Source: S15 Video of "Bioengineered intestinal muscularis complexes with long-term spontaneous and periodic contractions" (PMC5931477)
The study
The authors develop a serum-free medium for cells isolated from the intestinal muscle layers (smooth muscle cells, enteric neurons and glia, interstitial cells of Cajal), film their movement, and test drugs aimed at each cell type. Freshly isolated muscle strips are the native-tissue comparison.

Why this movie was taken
It is the native-tissue part of the test with tetrodotoxin (TTX), a neural blocker. Non-GFP muscle strips from young mice were kept 6 h in DMEM with antibiotics at 37°C. The movie is grey-scale phase contrast with no fluorescent marker. Segments play one after another, before then after TTX, for 10 µM (movie time 0:01-0:45), 400 µM (0:46-1:31) and 1 mM (1:33-2:17). TTX was incubated for 5 min at 37°C before the 'after' filming, so there is a gap. Filming was at room temperature, 40x magnification, played at 2x speed; each segment covers about 45 s. Arrows mark the spots where intensity was measured. No scale bar is stated.

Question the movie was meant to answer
Does TTX change the movement of the muscle strips, and does this depend on concentration?

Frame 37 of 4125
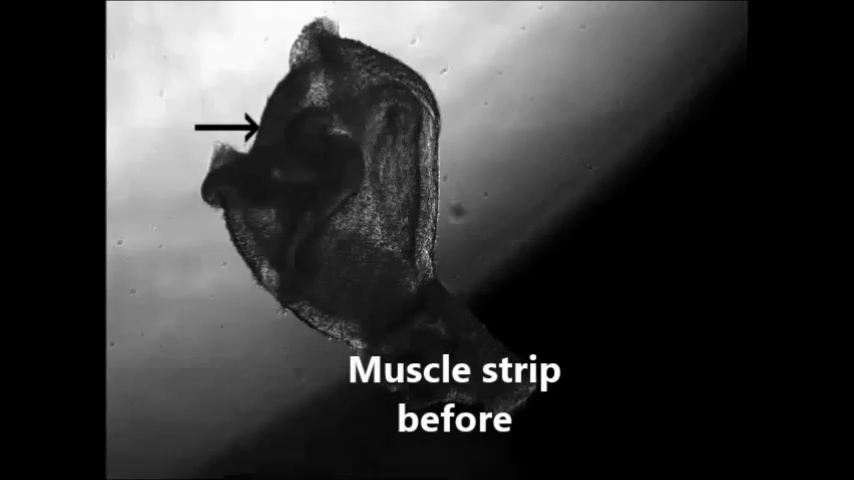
This is a piece of mouse intestinal muscularis: probably circular and longitudinal smooth muscle still layered together, with the myenteric plexus of enteric neurons and glia between them and interstitial cells of Cajal (ICC) alongside. In intact gut, ICC generate slow waves that spread electrically into the muscle. Calcium entry through L-type channels then drives myosin to shorten the cells, and enteric neurons adjust that rhythm with excitatory and inhibitory transmitters. TTX blocks most voltage-gated sodium channels, so it should silence nerve spikes while leaving ICC pacemaking and calcium-driven contraction largely intact. Movement that survives TTX would point to a myogenic or ICC origin, although 10 µM is already well above the dose that usually blocks enteric nerves, so effects seen only at 400 µM or 1 mM could be off-target.

Here, before the first dose (10 µM), the strip is a coherent tissue that has curled and folded on itself, probably from resting muscle tone and the release of its attachments. Light passes through the thinner margins, where a fine grain shows, but hardly through the overlapping folds. The arrow marks a free edge, where shortening would shift the tissue boundary. One frame cannot show whether it is contracting, and individual cell types cannot be told apart without markers.

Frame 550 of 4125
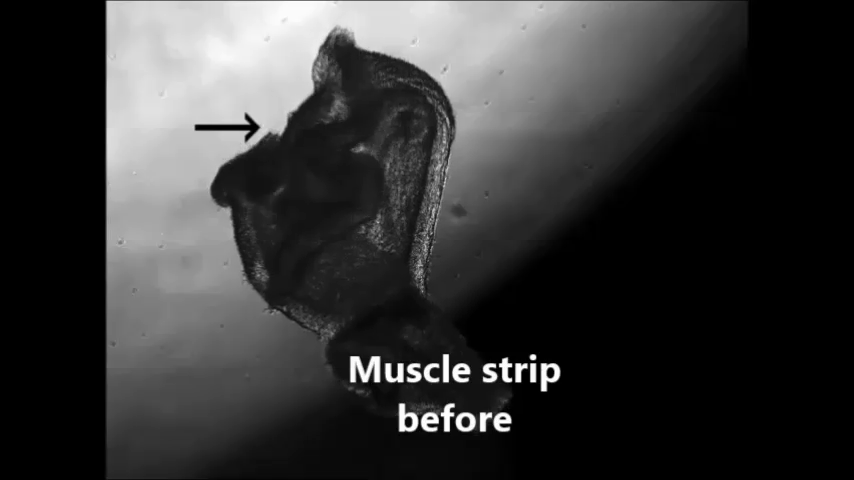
The undrugged strip is beating rhythmically by itself, so its smooth muscle is still excitable and generating force after six hours in medium. Over roughly 34 s of real time (allowing for the 2x playback) it contracts about eleven times, once every 3.1 s. In each beat the margin at the arrow puckers into a notch, the upper tip tilts toward the body and the side lobe pulls in; then all three spring back. The folds move relative to one another while specks on the dish stay put, so this is not stage drift or simple floating.

Tip, margin and lobe reach their contracted positions within about half a second of each other. Excitation therefore probably spreads quickly through coupled smooth muscle, rather than each region contracting alone. The tip's swing grows by more than half during this period, perhaps because stronger beats recruit more muscle or because the folds work loose.

Such regularity fits ICC slow waves triggering L-type calcium entry. Intrinsic muscle activity and rhythmic nerve firing could each also drive it, and the baseline alone cannot separate them.

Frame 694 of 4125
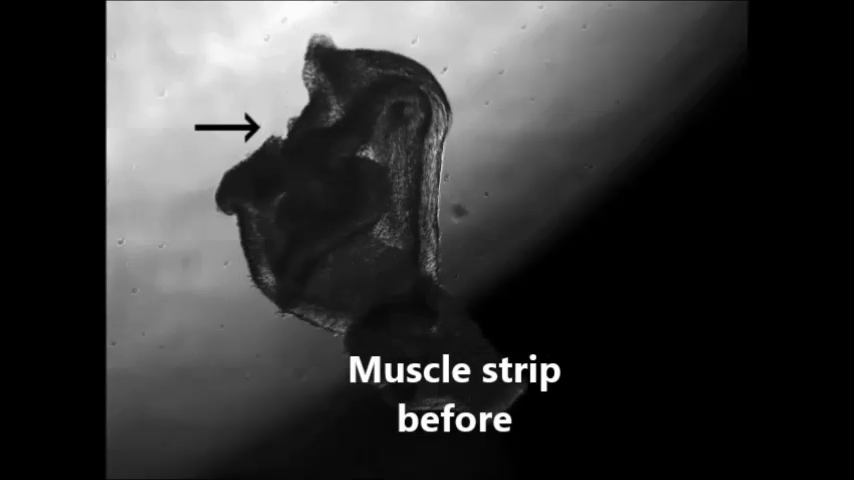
The strip keeps the same rhythm and relaxes almost fully between beats. In roughly 10 s of real time the muscle tightens three more times, about 3 s apart: the margin at the arrow puckers into a notch, the tip tilts over, the side lobe pulls in and up, and the translucent window between the folds narrows. Each time it relaxes, the margin smooths and the lobe drops back outward. Filming stops while the muscle is tight, during the third of these contractions.

The full release between beats shows that calcium is cleared and myosin switched off as regularly as they are switched on, so the muscle is not simply stuck at high tone. The interval fits ICC slow waves in cooled tissue: in whole mouse small intestine, contractions paced by myenteric ICC come at about 37 per minute, or every 1.6 s [PMC7817771], and slow waves generally slow with cooling. Rhythmic nerve input remains possible, which is what TTX should test.

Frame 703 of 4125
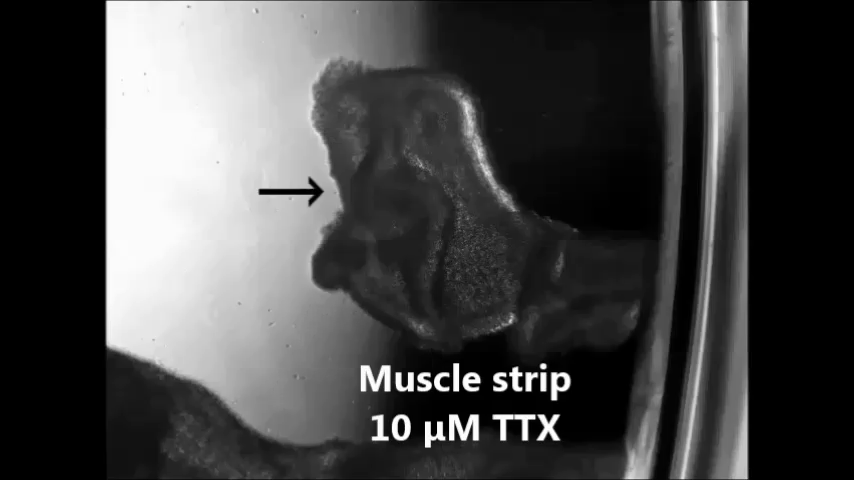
The strip has now had about five minutes in 10 µM TTX, long enough for the toxin to diffuse into thin tissue, though perhaps less evenly into the thick folds. TTX-sensitive sodium channels should be blocked there, stopping action potentials in enteric axons, but the movie shows no nerve activity directly. This looks like the same strip, repositioned beside the vessel wall, because the upper tip, side lobe and intervening notch are recognisable; a second tissue piece is also in view.

Its posture is intermediate, probably partly contracted: the tip is drawn up and the edge opposite the arrow is slightly indented, although the arrow's margin is only a shallow concavity. One moment cannot show whether this is a beat in progress or raised tone. Repositioning changed the view and lighting, so greater translucency cannot be read as lost tone. If regular beats follow, nerve spikes are probably not needed to drive them.

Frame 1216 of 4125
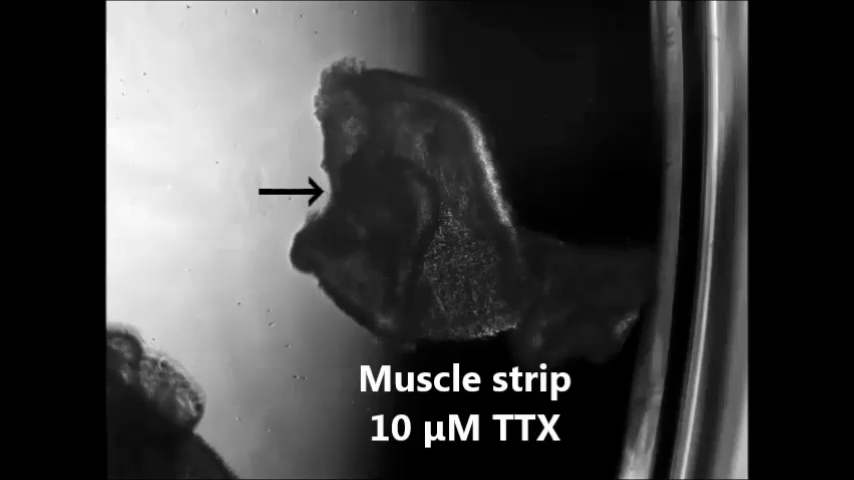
The muscle keeps contracting and relaxing in 10 µM TTX, so this movement probably does not need nerve spikes. Over roughly 34 s of real time the strip contracts repeatedly. In each contraction the tip rises and draws away from the free edge while the side lobe pulls in beneath the arrow; then the tip sinks back and the lobe moves outward. Once a regular run is under way, beats come about every 3.8 s, slower than the 3.1 s baseline, but their excursions are at least as large. The deepest relaxations tend to follow every second contraction, so beats come loosely in pairs.

The likeliest drivers are ICC slow waves or the muscle's own excitability opening L-type calcium channels, which TTX does not target. The longer interval could mean loss of an excitatory nerve influence on the pacemaker, but cooling on the microscope would do the same. TTX-resistant sodium channels in some enteric neurons, or incomplete penetration of the folds, remain possible.

The second tissue piece also moves. Its fringe bulges out and withdraws in irregular bursts, one coming as the strip is most relaxed and others as it contracts. That suggests it paces itself, while the fixed vessel wall rules out stage drift.

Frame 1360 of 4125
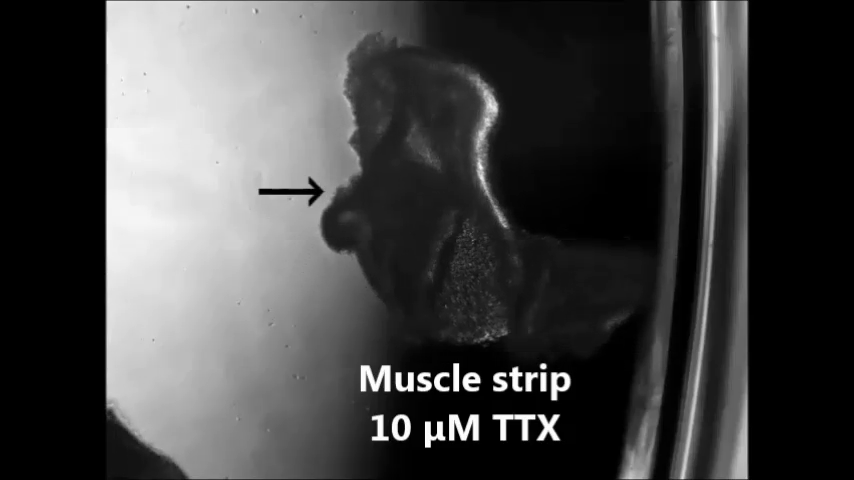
The strip's smooth muscle still contracts strongly and relaxes in 10 µM TTX, so any loss of nerve firing has not removed its ability to generate force. Over about 10 s of real time the strip tightens three times at even intervals of about 3.7 s. In the first and last contractions the tip rises, the side lobe pulls in below the arrow, the opposite margin pinches to a waist and the granular translucent window narrows. The middle one is weaker: the lobe and tip move, but the opposite margin does not pinch.

A steady interval with unequal strength suggests that the pacemaker fires regularly while the muscle's response varies. Calcium entry may differ between beats, or excitation may sometimes fail to reach part of the strip.

The second piece advances quickly with the strip's first contraction, advances again less far just before the second, and stays withdrawn through the third. This supports independent pacing, probably by local ICC or intrinsic muscle activity rather than shared fluid motion.

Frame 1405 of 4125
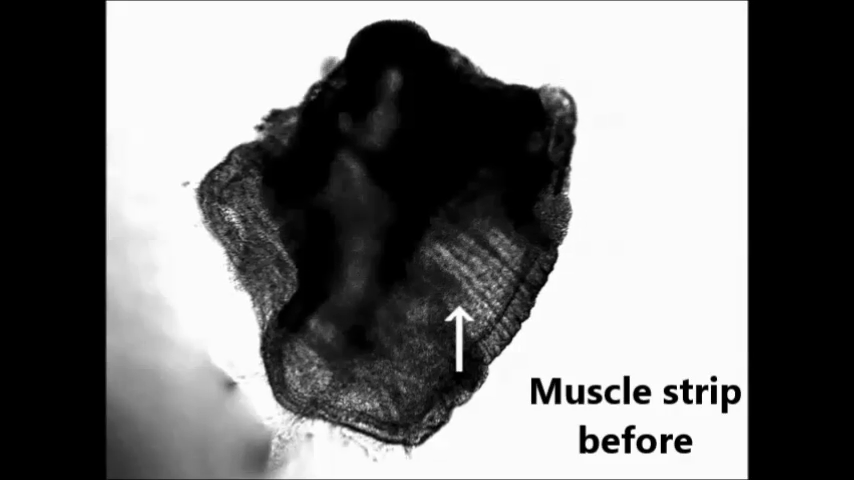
The first strip's smooth muscle is letting go after its last recorded contraction in 10 µM TTX: within about 1 s of real time the tip sinks back toward the free edge and the side lobe drops below the arrow. The granular window is still narrow, so relaxation is incomplete when filming stops. Contraction and release therefore both persist to the end of this dose, again suggesting a myogenic or ICC drive.

The 400 µM test now begins with what looks like a different, undrugged piece, so it needs its own baseline. Above the arrow, evenly spaced parallel ridges run toward a scalloped edge. These are probably smooth muscle bundles, or pleats made when the crossing layer shortens; they are not sarcomeres, which smooth muscle lacks. Contraction here should appear as changing ridge spacing or tissue thickness. One view cannot show whether it is beating.

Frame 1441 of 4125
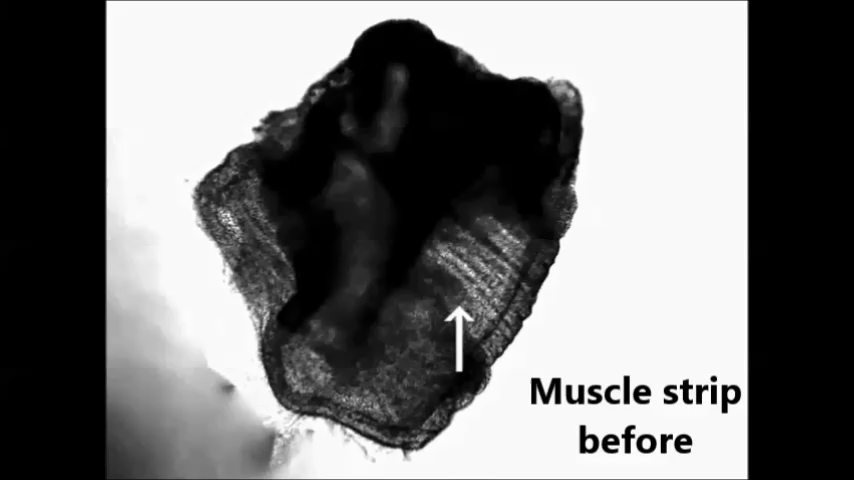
The untreated second piece is also moving on its own, probably relaxing from a contraction already under way when this segment began. Over about 2.4 s of real time it barely changes at first. It then spreads within roughly a second, as the side lobe and the opposite shoulder both move outward, and holds that shape. Opposite edges moving apart argue against drift of the whole piece.

Above the arrow, the ridged area transmits more light, its ridges look more continuous and the adjoining scallops flatten. This fits smooth muscle lengthening and thinning as calcium falls and myosin is dephosphorylated, and favours contraction pleats over fixed bundles for at least part of the pattern. A small bulge on the opposite upper margin disappears against the body meanwhile, so one layer or region could instead be shortening while another is stretched. A slight focus change could add to the brightening. One partial cycle gives no baseline rate yet.

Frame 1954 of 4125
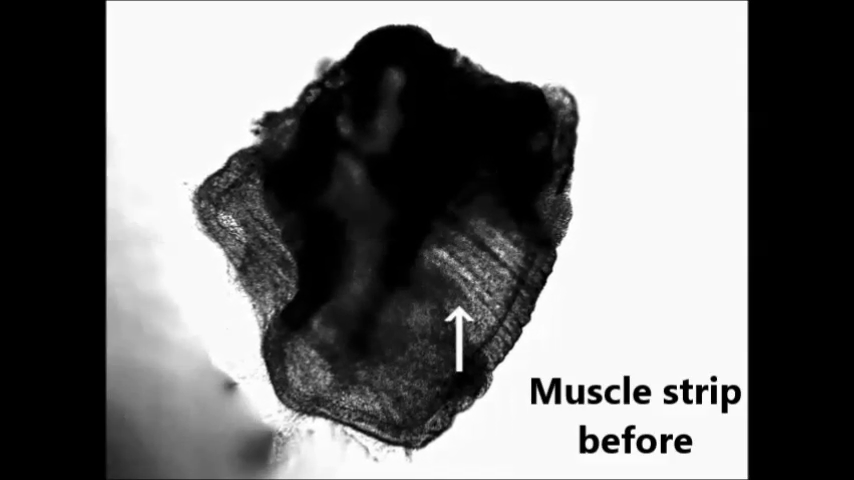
The untreated second piece beats steadily, contracting about every 3.0 s through roughly 34 s of real time, some eleven or twelve beats in all. In each beat the shoulder beside the ridges draws in, the opposite lobe moves a little, and the bulge on the opposite upper margin emerges; as the muscle lets go, the flanks spread and the bulge sinks behind the body again. The outline moves about half as far as in the first strip, probably because the thick central folds leave little slack.

So regular a cycle, close to the first strip's 3.1 s, suggests that the same kind of pacemaker runs both pieces at this temperature. ICC slow waves or intrinsic muscle excitability probably drive it, with nerve input still possible. The interval ends in a contraction, with the shoulder drawn in and the bulge exposed. Above the arrow some ridges are then harder to follow than in relaxation, which fits pleats or bundles being folded as the layers shorten, although focus may contribute.

Both a rate and a size of movement are now available for the 400 µM comparison.

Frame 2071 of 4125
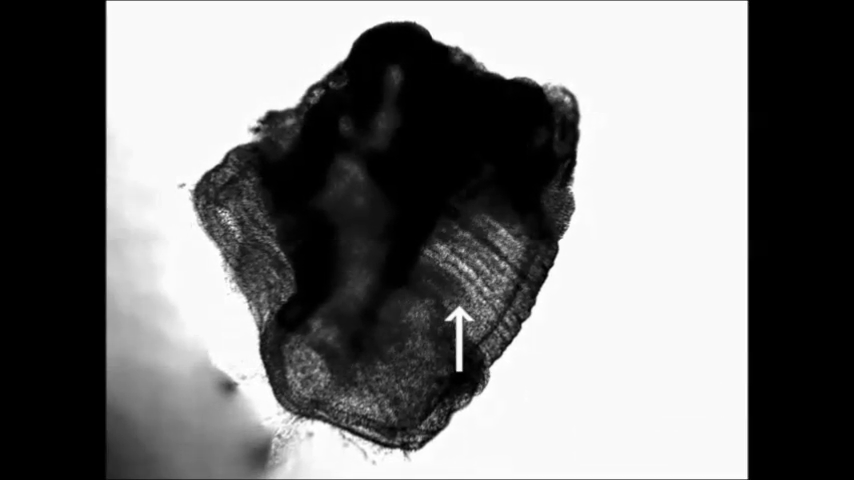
The untreated second piece is beating evenly. Within about 8 s of real time its smooth muscle releases the contraction already present, then contracts and relaxes twice more. Each time, the shoulder beside the ridges moves outward as the bulge on the opposite margin vanishes; it then pulls in as the edge scallops sharpen and the bulge returns. The piece finishes relaxed.

Successive contractions are about 3 s apart and similar in extent, matching the rhythm earlier in this baseline and close to the first strip's. Similar ICC or intrinsic muscle pacing is therefore plausible, with excitation reaching about the same amount of muscle each time, though nerves are not excluded.

The ridges above the arrow are regular again with relaxation, which weakens my pleat interpretation: some are probably lasting muscle bundles that contraction folds or hides. The same posture and debris layout suggest this is still the end of baseline, so it shows nothing yet about 400 µM TTX.

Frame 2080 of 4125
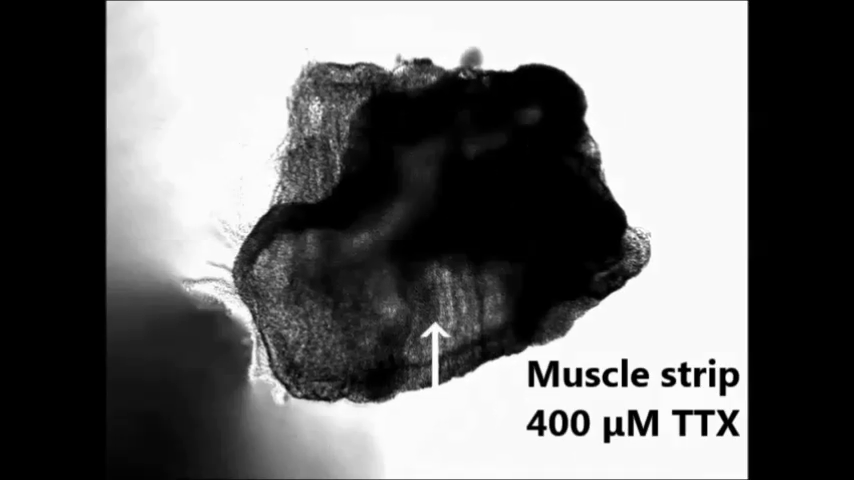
The second piece has now had about five minutes in 400 µM TTX, and the label confirms that the beating in the previous note was its baseline. At this dose the toxin should reach well beyond the usual enteric nerve sodium channels. From other work, Nav1.5, which contributes to gut smooth muscle excitability, is blocked by micromolar TTX, while Nav1.8 and Nav1.9 need up to millimolar amounts for complete block [PMC3446747]. So 400 µM could remove much, but perhaps not all, of the resistant current. Lost movement would therefore not prove a neural drive.

The piece is recognisably the same but has been turned. The ridges turned with it, which favours real muscle bundles. Its posture is ambiguous: the nearby edge is less scalloped, as in relaxation, yet the translucent ridged area is smaller, as in contraction. Repositioning and refolding could explain both. No beat is visible in the brief moment since the cut, too short to indicate inhibition against a roughly 3 s baseline interval.

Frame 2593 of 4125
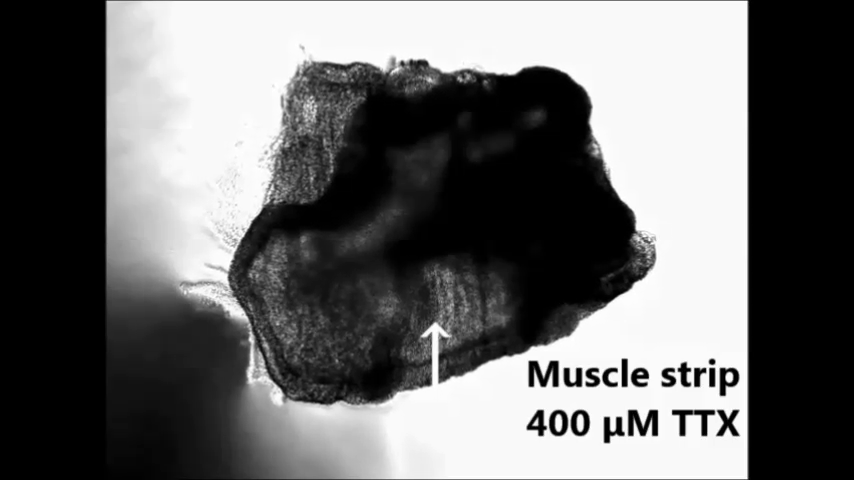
The second piece keeps contracting and relaxing in 400 µM TTX, so its smooth muscle can probably be driven without sodium-channel spikes. Over roughly 34 s of real time the bulge on the margin opposite the arrow re-emerges about every 4.0 s and sinks behind the body between beats. When it is hidden the two side edges move slightly apart; when it is exposed they draw in, the same pairing seen at baseline. The bulge was exposed just after the cut, so the posture I called ambiguous was probably contracted, and the piece is now relaxed.

The rhythm is regular but about a third slower than the 3.0 s baseline, while the edges move about as far as before. The drive to each contraction therefore seems intact and mainly its timing has changed. Loss of nerve input or of resistant sodium current might slow the pacemaker, but so would cooling, and no untreated piece was filmed for as long.

Survival at this dose argues more strongly than at 10 µM for calcium-based drive. ICC slow waves, which in other work depend on calcium release opening Ano1 chloride channels [PMC7093646], could trigger L-type calcium entry. Poor penetration into the thick folds remains possible.

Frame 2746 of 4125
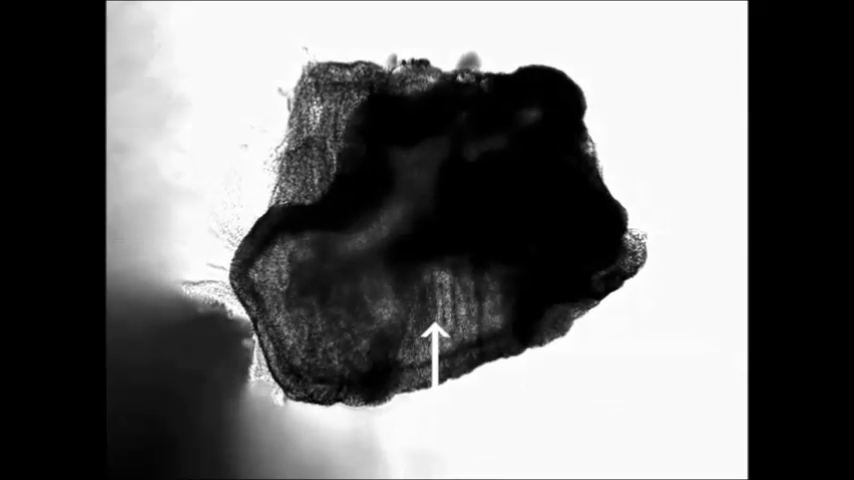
The second piece keeps beating in 400 µM TTX until this segment ends, so no delayed silencing appears. Over about 10 s of real time its smooth muscle contracts three times: the far lobe and the thin granular flap on the other side draw toward each other as the bulge between them emerges. The lower margin beside the vessel wall barely moves, probably because it is tethered there, so shortening shows mainly at the freer edges.

The contractions are about 4.2 s apart and similar in extent, with the bulge emerging fully each time. The slower rhythm therefore holds steady to the end, against 3.0 s before TTX, rather than breaking up into missed beats. That is what a slowed pacemaker would give; progressive failure of the muscle to respond would instead give smaller or skipped beats.

Continued coordinated movement again favours ICC or intrinsic calcium-based drive. The ridges near the arrow stay regular even during contraction, further supporting lasting muscle bundles over pleats.

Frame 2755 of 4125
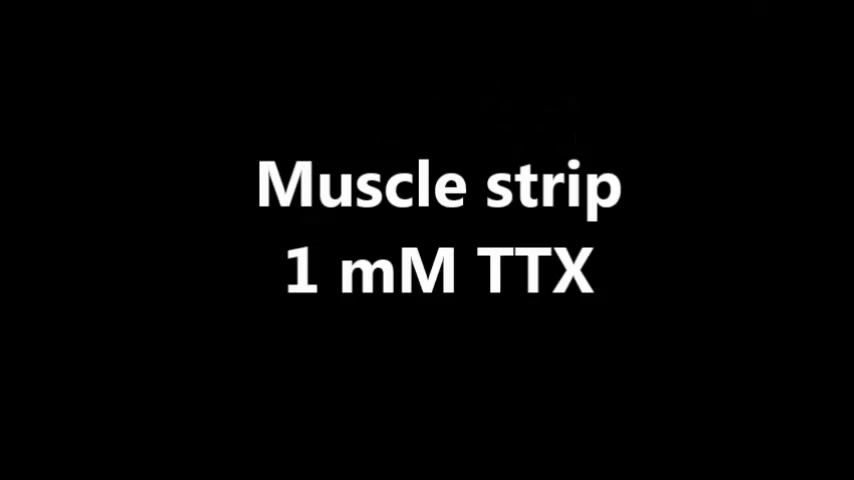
No muscle is in view: a title card for the 1 mM test follows the second piece's last recorded beats, so nothing new can be said about contraction. Movement has so far persisted at 10 and 400 µM with no clear loss of size, which makes nerve spikes an unlikely requirement for beating. Its interval was longer after TTX both times, from 3.1 to about 3.8 s and from 3.0 to about 4.0 s, so a subtler effect on rate is possible.

From other work, TTX-sensitive sodium channels are blocked at nanomolar levels and Nav1.5 at micromolar, but complete block of Nav1.8 and Nav1.9 takes up to millimolar amounts [PMC3446747]. Going to 1 mM could therefore finish off resistant current, where the tissue has any, while adding nothing at ordinary nerve channels. If beating survives, ICC pacing or intrinsic muscle excitability, with L-type calcium entry, would again be the likeliest drive. If it fails, a non-neural effect must be considered. For example, if the toxin was supplied with citrate, which is not stated here, that could bind calcium the muscle needs. The undrugged segment should come first and must supply its own baseline.

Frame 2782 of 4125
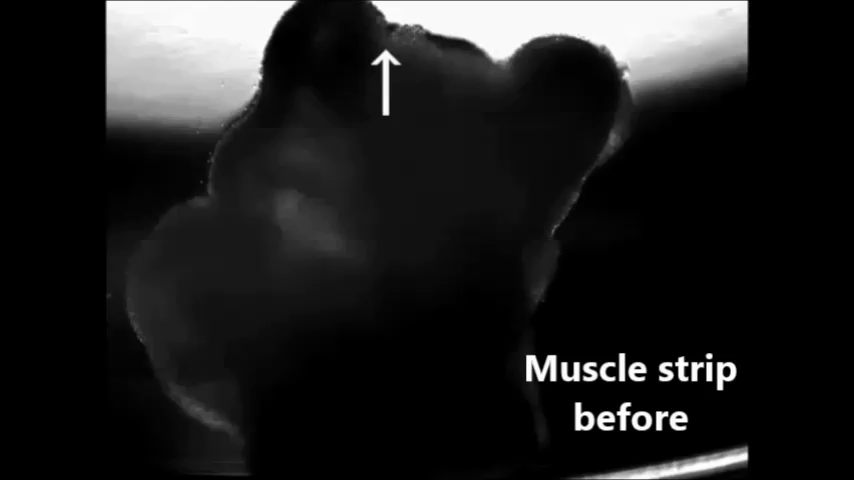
A new, undrugged piece of muscularis now supplies the 1 mM baseline; its outline matches neither earlier piece. It has curled into a compact mass of rounded lobes, probably because resting muscle tone rolls the layers up once they are cut free. Most of the body passes little light, partly because illumination falls off away from the upper edge, so beating will have to be read from the margins. The arrow marks a cleft beside one lobe, where fine granular material clings, probably loosened cells or connective tissue. Contraction there should narrow or deepen the cleft.

No margin clearly shifts over roughly 0.3 s of real time, far shorter than the roughly 3 s baseline cycles of the other pieces, so this says nothing about quiescence. If the piece is as thick as it looks, TTX may reach its core slowly, and beating that survives could include poorly exposed muscle.

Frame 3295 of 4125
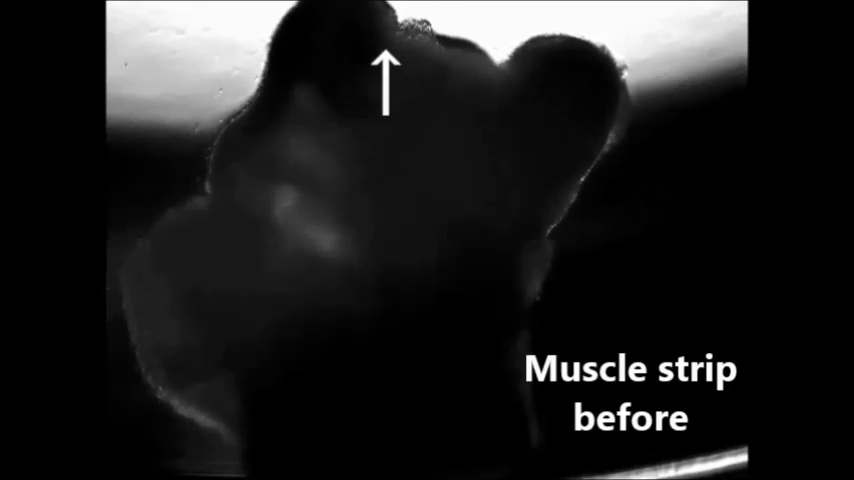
The third, undrugged piece of muscularis is also contracting by itself, and faster than the others: about every 2.3 s over roughly 34 s of real time, some fifteen beats. Movement is strongest at the cleft by the arrow. In each beat the lobe beside the cleft moves in toward it, the margin between the two upper lobes shortens, and the clinging granular material is carried along and heaped up; then the lobe falls back and the material flattens. The other upper lobe moves less than half as far, and the lower body shifts slightly in a similar rhythm. This is relative movement within the tissue, so it is probably local smooth muscle shortening that pulls on the rest.

The cleft's excursion is about as large as the second piece's biggest edge movement, though smaller than the first strip's. Most of the outline moves only a little, perhaps because the thick, rolled mass resists bending. Beats also vary in strength.

The quicker rhythm suggests a faster local pacemaker, perhaps from a different stretch of gut or a warmer dish. ICC, intrinsic muscle excitability or nerves could drive it. The 1 mM comparison can rest on this regular cleft movement.

